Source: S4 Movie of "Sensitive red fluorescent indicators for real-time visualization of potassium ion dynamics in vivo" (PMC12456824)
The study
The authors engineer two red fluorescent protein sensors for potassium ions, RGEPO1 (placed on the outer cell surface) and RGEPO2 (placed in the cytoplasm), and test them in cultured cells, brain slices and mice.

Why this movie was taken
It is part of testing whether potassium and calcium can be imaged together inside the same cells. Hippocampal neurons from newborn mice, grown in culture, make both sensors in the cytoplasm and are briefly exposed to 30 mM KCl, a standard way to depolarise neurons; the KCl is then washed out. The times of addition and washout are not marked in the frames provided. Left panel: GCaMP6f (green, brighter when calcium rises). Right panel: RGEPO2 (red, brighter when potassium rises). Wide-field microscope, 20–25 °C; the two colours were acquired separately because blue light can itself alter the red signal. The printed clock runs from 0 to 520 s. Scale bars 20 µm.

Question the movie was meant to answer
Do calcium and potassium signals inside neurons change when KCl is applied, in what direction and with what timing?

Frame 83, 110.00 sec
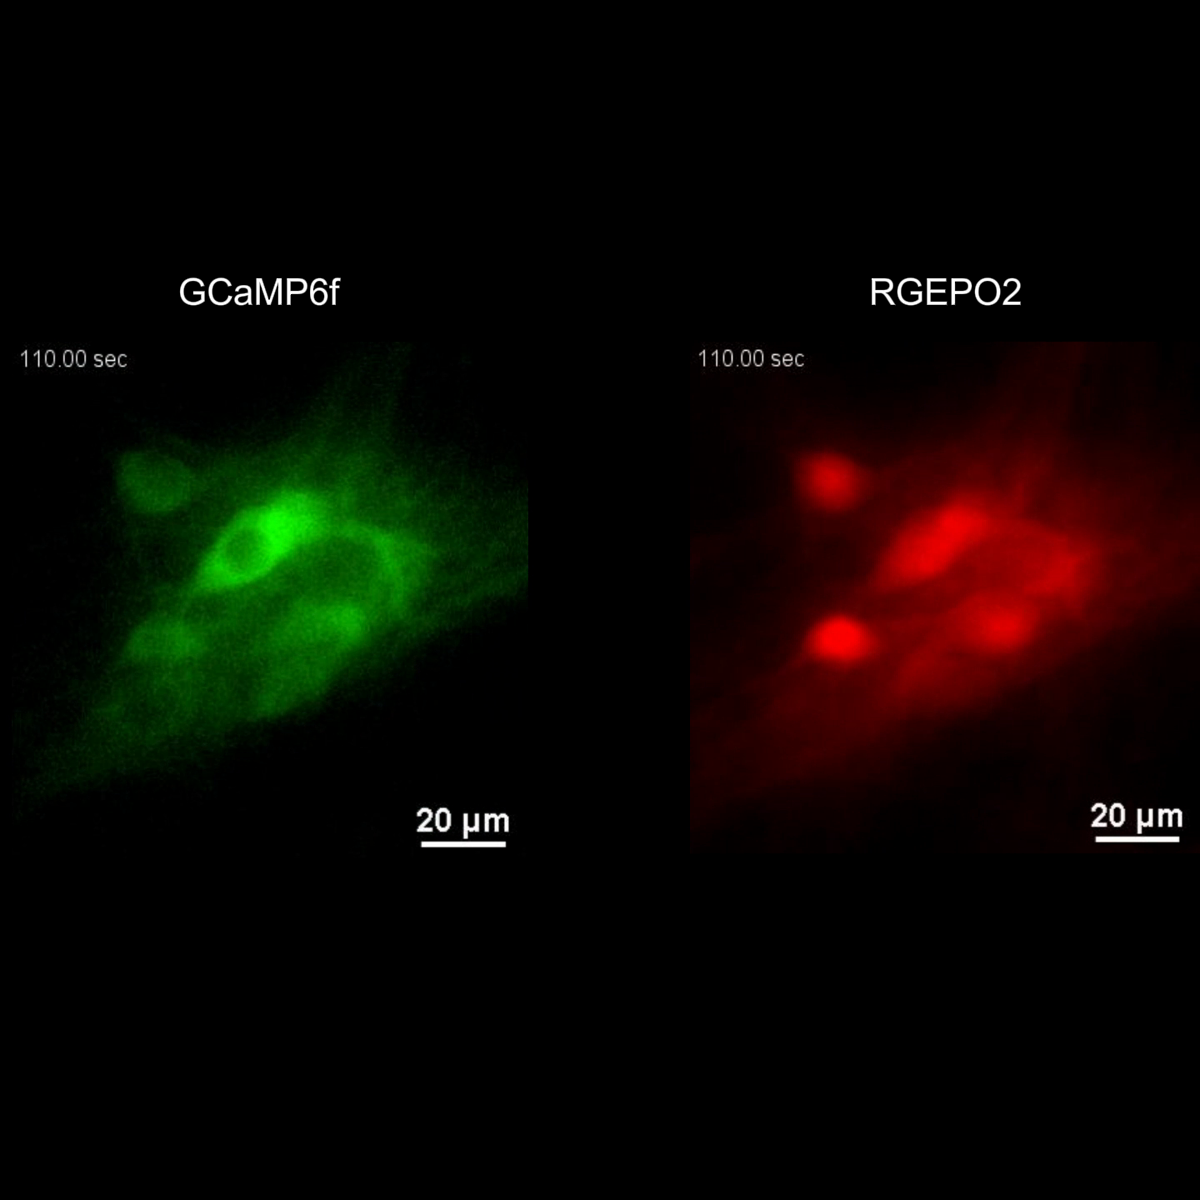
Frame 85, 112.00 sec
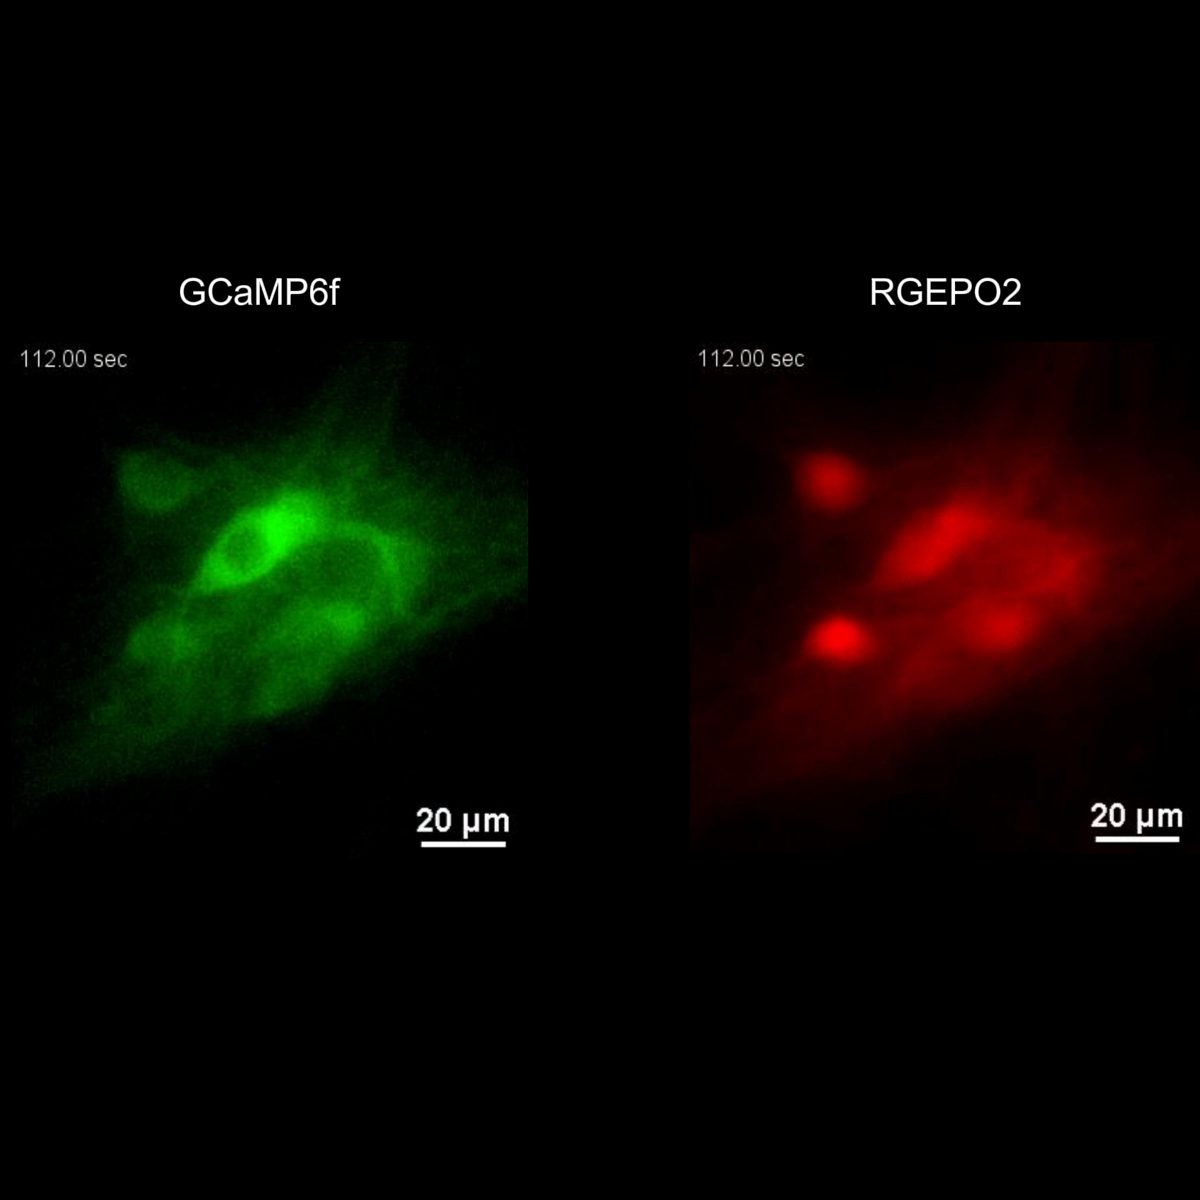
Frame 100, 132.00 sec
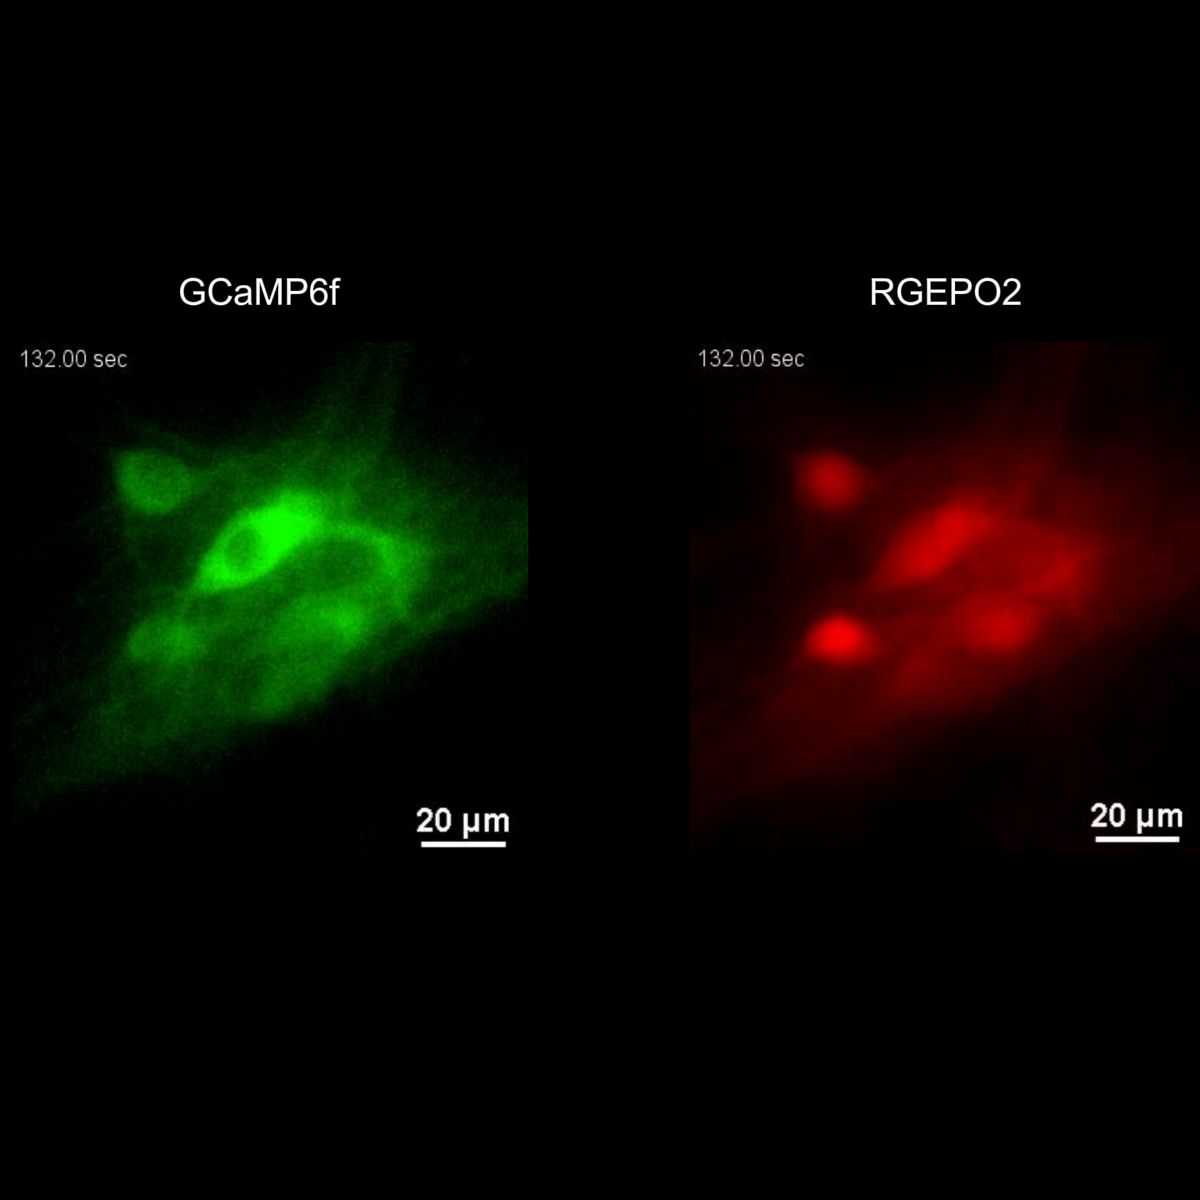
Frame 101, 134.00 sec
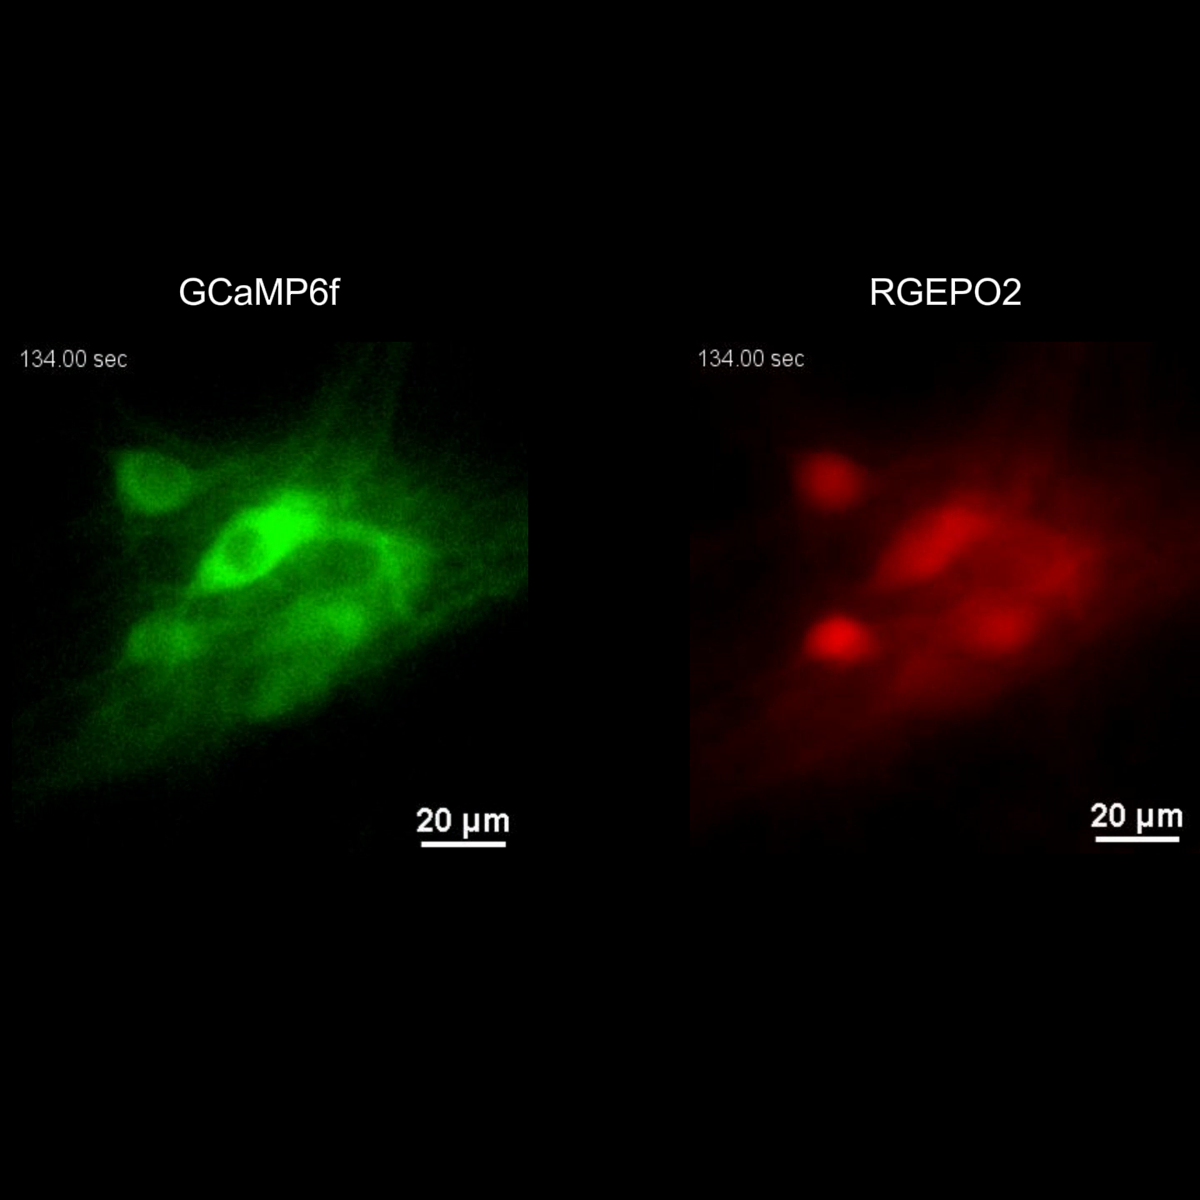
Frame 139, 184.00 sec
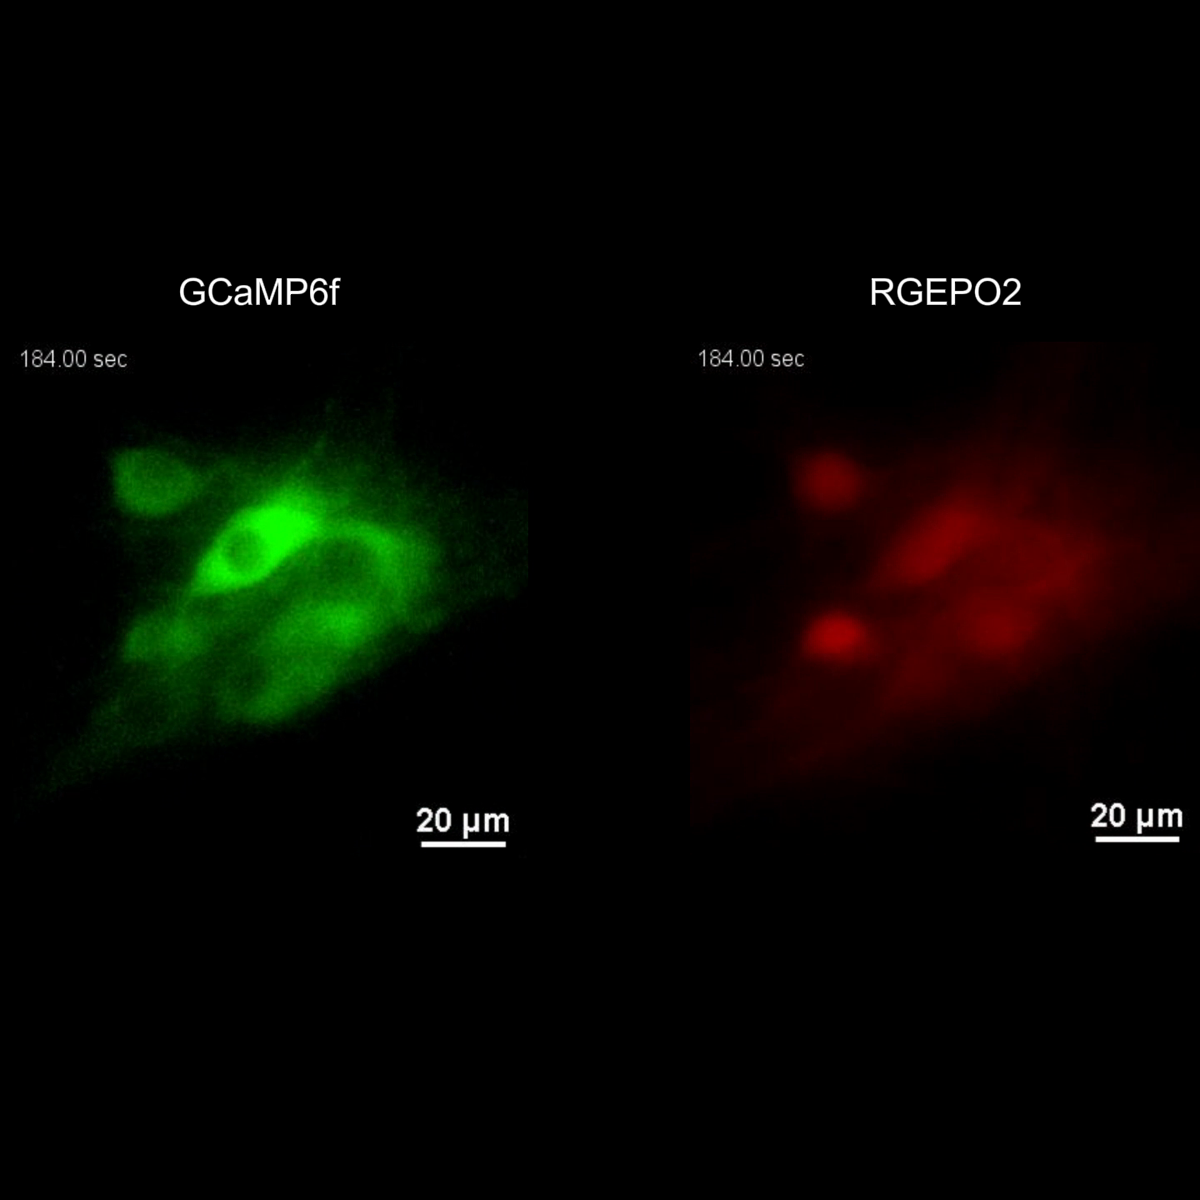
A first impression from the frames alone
The RGEPO2 fall coincides with the slow second calcium phase, not with the first calcium surge. Seen: the fast surge at 52 s produces no RGEPO2 fall. GCaMP6f reaches its minimum at about 76-84 s and climbs again to about 146-152 s. RGEPO2 starts falling at about 86 s and levels off at about 186 s, when the compact cells begin clearing calcium steeply. Inference: potassium loss, if real, may belong to a second state of the cells, such as sodium-loaded, swollen, acidified or partly depolarised neurons with calcium-activated potassium channels open, rather than to the initial depolarisation. A reversible calcium deregulation that opens potassium efflux is one idea. Swelling would lower internal potassium and dilute the sensor together. The background does not explain a second phase that begins while KCl is still labelled as present.

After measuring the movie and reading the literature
Slow potassium-sensor dimming overlaps second calcium rise
In this movie most of the dimming of an internal potassium sensor happens during a slow second calcium rise, not during the first surge, but the authors' own graphs already show this overlap in two of three cultures, and the third culture dims at once without a clear second rise.

What could not be tested comes first: no file blocks the second calcium phase or records pH, voltage, true bath potassium or an inert red protein. Timing is seen; cause is not.

Neurons carrying calcium and potassium sensors met 30 mM KCl at 50 s, with the switch back at 118 s (labels). In 5 of 5 soma ROIs, calcium surges by 52 s, reaches a trough at 73-84 s and peaks again at about 145-155 s, while RGEPO2 begins its main decline at 82-93 s and ends 48-54% down at 186-198 s. Bleaching, whole-field drift and defocus do not explain it.

'No fall with the first surge' is too strong: 4 of 5 ROIs are 4-9% below baseline by 64-70 s. That step coincides with a change in cell shape and may be partly geometric. Saturation prevents comparing calcium amplitudes.

The proposed meaning, potassium loss belonging to a second cellular state, rests on timing alone. The same overlap is plotted in 2 of 3 KCl cultures (Fig 5F, S24C). The third, S24D, lacks a clear trough and re-rise, yet dims at once to about -43%, though its red trace drifts beforehand and steps slightly before calcium. In the glutamate movie 4 of 4 ROIs lose 53-76% within about 24 s of the first calcium rise, so a second phase is unnecessary under that different stimulus. A later calcium bump there brings only 2-3 points more dimming, but near the sensor's floor. A block-by-block test in the main movie found no local link, but blur makes it uninformative.

I favour a shared cause (about 50%): prolonged depolarisation sustains calcium while ionic and pH load builds. Surface RGEPO1 outlasts the KCl bar in S24A-B, but in Fig 5B it drops soon after. Against my reading, red is almost flat at 64-82 s while calcium is still raised, and the sensor's roughly 8 s kinetics do not explain the lag. What the dimming measures is open: K-bound pKa is 7.82, so 0.3 pH units would by calculation dim it by 44%, whereas potassium alone would need to fall to about 6-17 mM. A reviewer asked for calcium chelation and received an in vitro titration.

The source plots the pattern but calls it 'concurrent'. Calcium-linked potassium loss in hippocampal cultures, BK-, NMDAR- and L-type-dependent, is published (PMC10663188), as is a delayed fall with 4-AP (PMC11178854). Only the wording of the lag is left as new. Low interest.

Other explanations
1. Acidification contributes substantially to the dimming (about 40%; compatible with the best explanation). For: K-bound RGEPO2 pKa 7.82, so by calculation pH 7.2 to 6.9 lowers the bright fraction from 0.193 to 0.107, -44%. Halving by potassium alone would need cytosolic K to fall from 140 to about 6-17 mM under assumed response ranges. High KCl acidifies PC12 cells through Ca pumps (PMC4094512). Against: no pH recorded here; FRET sensors report real K loss in neurons under other stimuli (PMC10663188, PMC11178854, the latter with donor/acceptor evidence against pH). GINKO2 agreement (S25D) does not clearly exclude pH (inference).

2. Second-state K efflux (first reader's idea: Ca-activated K channels, sodium loading, calcium deregulation) (about 15%). For: timing in 2 of 3 KCl cultures plus this movie; BK-, NMDAR- and L-type-dependent K loss in hippocampal cultures (PMC10663188). Against: S24D (1 of 3); S3 (4 of 4 ROIs, other stimulus). Not tested by any blocker.

3. Swelling or dilution alone (about 5%). For: the isolated soma's half-max area goes 2313 to 1944 to 2804 px. Against: that late widening of about 20% is small against a 50% loss, and wide-field light largely sums through depth. Measured in one reliable soma only; the second was clipped.

4. Bleaching, defocus or display artefact as the main cause (about 3%). Against: pre-stimulus slope at most 0.07 %/s in soma ROIs, no whole-field drift, background-subtracted loss of 52% persists.

5. Crosstalk or photoactivation hiding an early fall (about 10%, minor contributor). S11: strong brightening under blue light; channels acquired independently. The 52-58 s red bump is larger in haze (+8%) than in somata (+2 to +4%), which would fit scatter or bleed-through.

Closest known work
Nearest: PMC12456824 (source; opened): the same experiment, plotted in Fig 5F and S24C. Left as new: only the remark that the main fall lags the surge and overlaps the second calcium phase, which the passages read do not state in words.
PMC10663188 (opened in passages): cultured hippocampal neurons, GEPII and Fura-2; [K]i falls strongly during chemical LTP and needs BK, with NMDAR and L-type involvement; glutamate lowers it quickly. Same: Ca-linked K loss. Differs: not KCl, K and Ca recorded separately, ratio sensor.
PMC11178854 (opened in passages): GEPII in cortical cultures; bicuculline gives calcium peaking within seconds and a pronounced K fall; 4-AP gives a 'delayed decrease'; opposite donor/acceptor changes argue against pH. Differs: no KCl result seen, separate cells.
PMC12551949 (opened in passages): primer on RGEPO; nothing on a second phase in the passages read.
PMC4094512 (opened in passages): 59 mM KCl acidifies PC12 cells via Ca pumps; supports the pH rival; no K sensor.
PMC7711227 (not opened): review of KCl depolarisation. PMC9313431 (not opened): delayed calcium deregulation under glutamate; no K in the abstract shown.

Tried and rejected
Local link between calcium second phase and red fall: no correlation over 380 blocks, but blur-limited and without positive control. First local registration in a check did not converge; redone by grid search in a check, where fits remain poor at 64-80 s (shape change). First S3 ROIs in a check were misplaced; redone in a check. Swelling from half-max area: modest, one reliable soma. Bleaching, drift and focus tested. My earlier wording that a later S3 calcium bump 'adds nothing' is withdrawn: 2-3 points more fall, near the sensor floor. A possible stretch of the movie clock relative to Fig 5F was not tested and is not claimed.

